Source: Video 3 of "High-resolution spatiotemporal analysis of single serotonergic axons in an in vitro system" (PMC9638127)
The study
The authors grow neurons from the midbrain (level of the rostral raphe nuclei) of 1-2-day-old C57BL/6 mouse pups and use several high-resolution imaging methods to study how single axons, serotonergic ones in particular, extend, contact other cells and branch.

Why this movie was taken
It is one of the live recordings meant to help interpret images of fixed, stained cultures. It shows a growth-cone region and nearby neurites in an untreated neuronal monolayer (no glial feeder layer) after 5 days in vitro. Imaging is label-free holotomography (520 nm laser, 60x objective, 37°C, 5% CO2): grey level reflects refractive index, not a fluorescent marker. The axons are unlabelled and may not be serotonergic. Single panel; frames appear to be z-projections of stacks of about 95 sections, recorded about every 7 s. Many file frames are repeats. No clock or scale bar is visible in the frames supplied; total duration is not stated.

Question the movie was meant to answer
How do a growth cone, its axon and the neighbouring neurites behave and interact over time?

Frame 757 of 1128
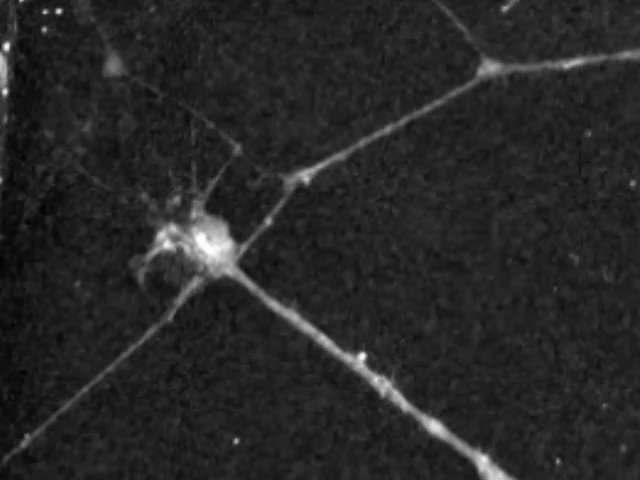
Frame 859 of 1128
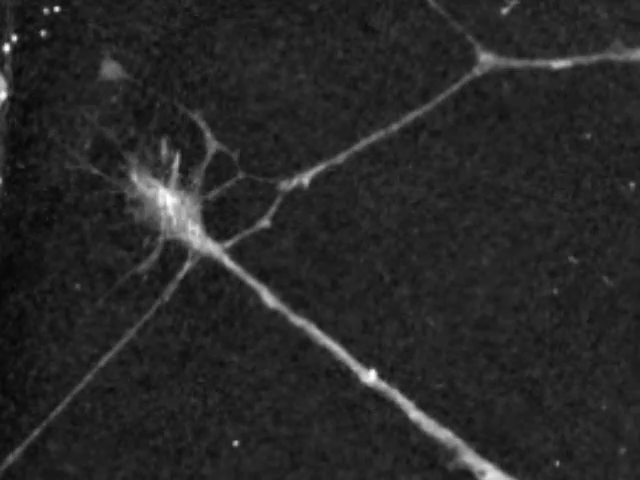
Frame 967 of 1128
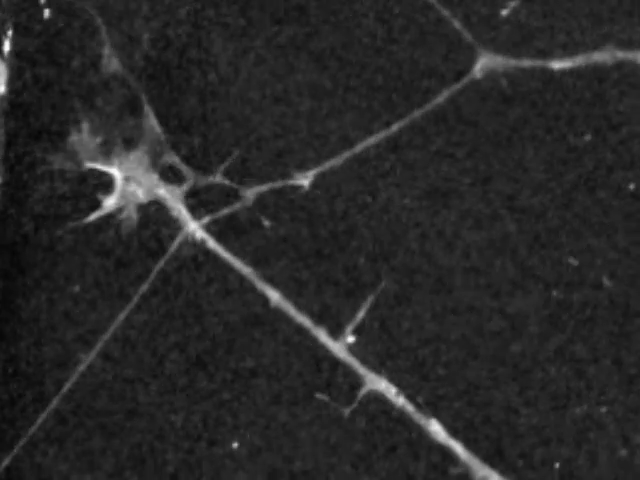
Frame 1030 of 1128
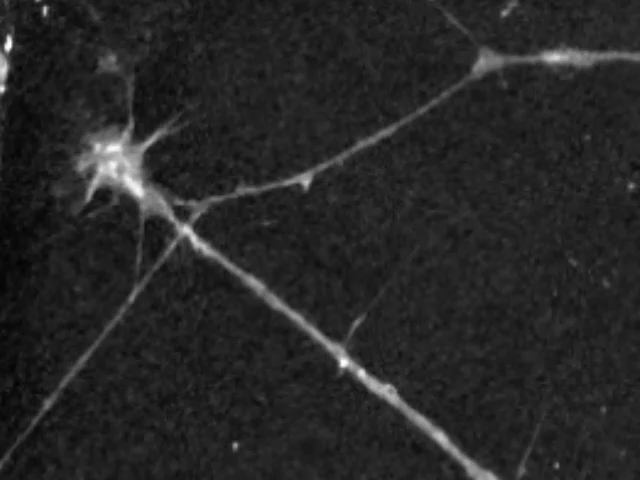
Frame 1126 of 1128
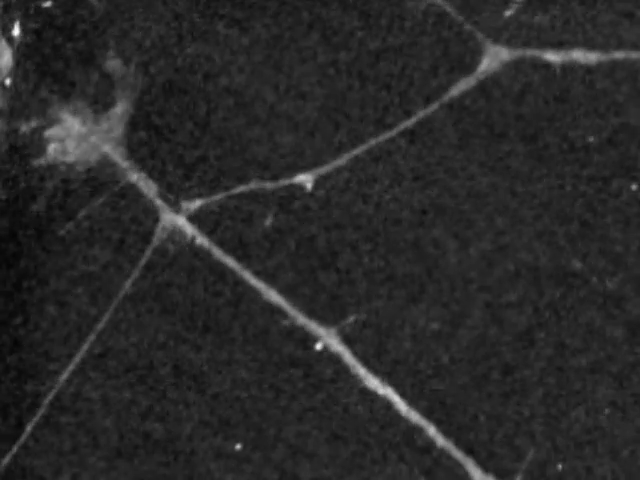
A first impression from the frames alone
The network changes topology: the branch junction migrates and the thin limb is rerouted through the growth cone. Seen: the thin limb first runs directly from the far corner to the neighbour's branch point. It is caught and kinked (740-772), a small mesh forms (804-967), and the limb then runs straight to the cone while the branch junction slides to the axon neck. The original junction site stays behind as a spiked nub on one smooth neurite, and no direct limb-to-nub link remains visible by 1029-1126. Established: in other cultured axons, zippering moves junctions and closes loops when adhesion beats tension. Inference: a single cone may act as the moving vertex that starts such a closure and changes which neurites run together, which goes beyond bending a neighbour. Detachment and reattachment of a very thin limb could look similar.

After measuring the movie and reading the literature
Growth cone gathers neighbouring fibres into a bundle
In one movie of one growing nerve tip, a forked neighbouring fibre was caught by the passing tip and its two branches closed together like a zip, so that the place where they part slid about 7 micrometres to the shaft behind the tip.

What cannot be tested first: there are no labels, no z stacks and no perturbation of adhesion or contractility, so the cause is inferred from order in time in one event (one fork, one movie).

Two branches leave a fork on a neighbouring neurite: a near arm ending on the growing axon, and a very thin limb running to the far corner. The cone catches the limb twice. The first contact (541-607) ends without migration of the fork. The second (741-757) kinks the limb. By 857-865 the limb can be read from the corner, through two vertices held by short arms to the cone, to the fork.

The place where limb and near arm part leaves the fork. Its median x is 306 up to frame 610, 298 at 611-740, 285 after the second capture, then from 847 it moves on to about 205. Kymographs show two ridges becoming one in order from fork to axon. From 847 to 1021 it covers about 6 µm in 4.8 min (scale from Fig. 8). The old fork stays within about 6 pixels. The former limb path falls from 18 grey levels to background, and the limb is seen entering the cone at 981-1047.

The observation is therefore real, and zippering of two adherent strands is the best reading. Mean speed fits the range in mouse olfactory axons (0.3-2 µm/min), and the last burst fits zippering induced by pulling. Loop collapse and pulling side protrusions are described there too.

Whether the cone starts it is open. For: a step of the split at the second capture and migration while the cone holds the limb. Against: one of two captures had no such effect; the split crept 8 pixels before the second capture, after the near arm had swung toward the link; and step and capture cannot be ordered. The cone is also not the moving vertex. Strand identity is good but not complete: the link is detected in 30 of 34 scans, the join is faint at 887-909, a neck protrusion grows along it from 913, and integrated brightness did not show two strands in the merged one.

The paper shows the mesh and late junctions in Fig. 8A and describes the top branch being lined up, but not junction sliding or zippering. The other live movies show no such event in sampled frames, nor the geometry for it. It is one clear example of a known process with a plausible but unproven new trigger.

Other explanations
1. Break and reconnect, with the cone supplying a new strand. For: link undetected at 841, 893, 901, 911; protrusion grows along it from 913; late merged brightness equals the near arm alone. Against: 30 of 34 scans show the link on the same line, limb continuous at 857-865 and 959-973, no retracting free end seen. About 0.14 as the main event; a mixed strand of limb and cone membrane is likely and compatible with zippering.
2. Zippering without need of the limb's capture: set off by the near arm's swing at about 590-620 and the pull of the advancing axon on its foot. For: 8-px creep before the second capture; first capture without migration. Against: step at the second capture, fast phases while the cone holds the limb. About 0.4; cannot be separated from cause by capture in one event.
3. The near arm only straightens after leaving a substrate dot near (268,222). For: the kink goes at about 885-970. Against: does not turn two ridges into one. About 0.05 alone.
4. Overlap in projection, focus or drift. Nub stable within about 6 px; z overlap without adhesion not excluded, but the bend shared at the vertex argues for a mechanical join. About 0.03.
(Rivals 1, 3 and 4 compete with zippering; rival 2 concerns only its cause.)

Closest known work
Nearest: PMC5478281 (Šmít et al. 2017, eLife), opened in passages. Mouse olfactory axons: adhesion against tension moves vertices at 0.3-2 µm/min, triangular loops collapse to one vertex, thin lateral protrusions attach to nearby axons and pull. Same: sliding junction, loop closing, side-protrusion contacts. Differs: zippering there occurs without direct growth cone involvement. Left as new: one example in midbrain culture with a passing growth cone holding one of the two strands.
PMC4699001 (Šmít et al. 2015 abstract), opened: 0.2-1 µm/min spontaneous, 1-3 induced by micromanipulation; its model has a perpendicular outer force on one axon, the mechanical analogue of the cone's pull. It cites Roberts and Taylor 1982, not opened.
PMC9638127 (source), opened: stills and line-up of the top branch, no zippering.
PMC4624864, listing only: traction of growth cones, not neighbour rearrangement.

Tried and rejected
Mass conservation of the merged strand: does not decide, and late values lean against two full strands. Per-column merge times by ridge count: unreliable, out of order at x=250, 255 and 260, because faint links are missed and the substrate dot and filopodia add ridges; kymographs and the split-point medians were used instead. Fixed-dot drift check at (240,411): particle lost after frame 201. Upper-right branch point: wandered 11 px in x with its own shape changes, not used. Split-point values of single scans jump to x=263 (substrate dot) or 238; 981-1000 has a median of 246, out of order, n = 4, for that reason. My earlier statement that the fork was stable until 740 was tested and withdrawn. Ten searches (the tenth not needed) found no paper on a growth cone starting zippering between other strands: in fact nine searches were made; older and closed literature is not covered.

